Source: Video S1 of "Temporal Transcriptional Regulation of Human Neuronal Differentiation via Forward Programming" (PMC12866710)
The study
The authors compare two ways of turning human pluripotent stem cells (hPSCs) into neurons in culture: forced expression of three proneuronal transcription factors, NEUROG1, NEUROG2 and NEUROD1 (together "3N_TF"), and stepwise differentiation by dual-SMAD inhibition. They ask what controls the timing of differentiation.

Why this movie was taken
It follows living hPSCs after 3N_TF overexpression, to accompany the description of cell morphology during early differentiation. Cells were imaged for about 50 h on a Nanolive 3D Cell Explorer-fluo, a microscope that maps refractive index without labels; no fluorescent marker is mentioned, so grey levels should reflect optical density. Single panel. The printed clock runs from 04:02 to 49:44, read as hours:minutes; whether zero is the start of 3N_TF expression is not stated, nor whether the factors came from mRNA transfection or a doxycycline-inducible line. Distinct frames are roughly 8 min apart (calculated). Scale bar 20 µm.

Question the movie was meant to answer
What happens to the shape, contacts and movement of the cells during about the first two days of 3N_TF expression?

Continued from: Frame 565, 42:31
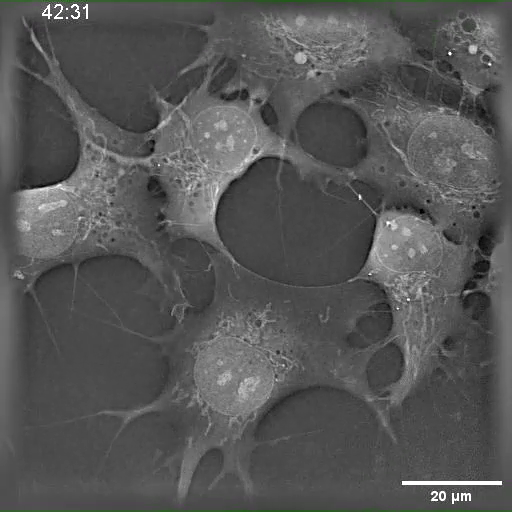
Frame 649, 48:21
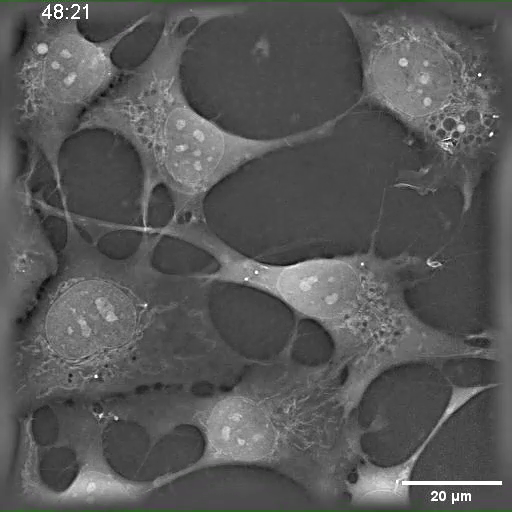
Cells are still dividing near the end of the movie. The upper flat cell, recognisable by one dense droplet, has a nucleus about 20 µm across at 44:27; by 45:26 it is a dense, spike-fringed body with no nuclear outline, and by 45:59 a sphere about 16 µm wide. It splits into two at 46:16, and both halves have re-spread by 46:49, one carrying the droplet, its nucleus only about 13 µm across at 48:21. A second division probably runs at the field edge: the right-hand spindle rounds by 44:44, leaving a taut thread, and a daughter-sized dense body about 10 µm wide at 45:09 becomes a spindle along that thread by 45:17. Chromosomes were not resolved.

In the earlier pair, the beaded thread is gone by 44:27, and the left one's nucleoli become fewer and larger, as expected in G1. Both sisters elongate and look denser than the flat cell, which keeps its broad shape. The left one's arm, tapering into a strand about 50 µm long, appears drawn along an existing bridge as its body moves away. Its broad upward lamella at 47:22 is withdrawn within an hour, leaving a thin thread. Neuron-like shape thus remains provisional, within a network of bridged, perforated contacts.

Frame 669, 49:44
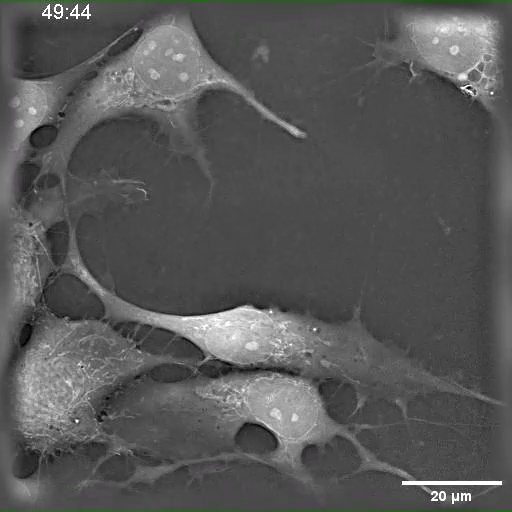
The upper cell, probably a product of the 45:09 edge division, gains its most neurite-like process by breaking a contact and backing away. Its bridge to the right-hand cell has parted by 48:29, leaving a free arm. Its nucleus then travels about 18 µm away past a fixed particle, while the tip stays within about 6 µm of one place. The arm thickens into a smooth, blunt shaft, perhaps filled by microtubules, but it was not made by tip outgrowth.

The dense sister stays bipolar as its spiky side protrusions come and go. Its nucleus moves mainly after 49:11 toward the long arm, with organelles trailing behind. The lower cell shifts its mitochondria-like network from one side of the nucleus to the other, suggesting repolarisation.

The large flat cell probably starts to enter mitosis. Its nucleus and nucleoli are clear at 49:11, fade by 49:27, and by 49:44 it has thickened, with no nuclear outline and a fringe of fine fibres, the order seen before earlier divisions. The movie ends before it rounds fully, so contraction is not excluded.

Cells thus end elongated, motile and loosely bridged; stable neurites remain unproven, as does 3N_TF's role without a control.

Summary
In other work, neurogenin-induced human stem cells slow their proliferation, become postmitotic and look bipolar by day 4 (PMC4299601). Here, on an earlier timescale, the cells loosen from a cohesive group into motile, elongated, loosely bridged cells, yet keep dividing. At 04:02 they form a flat island with smooth edges. Probable sisters re-spread and polarise at 08:01–09:08. Contacts then open and re-form, and the cells migrate as a chain by 13:03. Rounding followed by two bodies is seen at 11:40–12:13, 18:28–18:53, 22:22–23:00, 40:09–40:59 and 45:26–46:16, about 25–50 minutes each.

From about 20:04, compact cells with tapering arms are bridged to flat neighbours. The longest-held arm lasts about three hours (26:06–29:02) but behaves more like a stretched tether. After apparent field changes at 30:00 and 33:17, cells repeatedly spread lamellae, draw the nucleus in and reverse. At 49:44, dense spindle-shaped cells and flatter cells coexist. Actin protrusion, actomyosin tension and adhesion turnover probably drive these changes, though none was labelled.

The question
The movie answers partly. Shape shifts from broad and packed (04:02) to compact, bipolar or multipolar (29:02, 33:17, 49:44), but unevenly and often reversibly: one multipolar cell of 18:53 is flat by 23:00 and probably entering mitosis by 29:02. Extended contacts give way to bridges and perforated networks (33:17), although cells re-adhere as well as separate. Cells move throughout by changing polarity and shifting nuclei, most clearly at 32:27–33:46 and 34:11–36:41.

No stable neurite was followed from outgrowth to persistence. Field changes, the backward clock and probably skipped time before 08:01 prevent continuous tracking, so the trend partly compares different cells. Without a control or identity marker, neither dependence on 3N_TF nor neuronal commitment can be shown.

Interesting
1. Division is frequent and late. Five sequences end in two bodies, two more are probable (the 08:01 pair; field edge at 45:09), and two cells may be entering mitosis (29:02, 49:44). Uneven cell-cycle exit, low factor dose or simply early time could explain it. Confidence is high for division, low for cause. Test with H2B and FUCCI reporters alongside single-cell 3N_TF levels, with uninduced controls.

2. Neurite-like arms can arise without tip outgrowth. Daughters re-extend within minutes along threads left by the rounded mother (41:07, 45:17), and one cell makes an arm by backing away from a nearly fixed tip (48:29–49:44). I am fairly confident of the motions, not of the arms' identity. Test with live tubulin and actin reporters, TUBB3 or MAP2 afterwards, and myosin inhibition.

3. Nuclei and nucleoli look smaller late: roughly 16–25 µm long with large, irregular nucleoli at 04:02, but mostly 12–18 µm with rounder nucleoli after 33:17. Recent division accounts for some of this, since daughters have 12–13 µm nuclei; reduced ribosome production could add to it. Confidence is moderate for the difference, low for cause. Test with nuclear volume, fibrillarin and EU labelling in tracked cells of known cell-cycle stage.

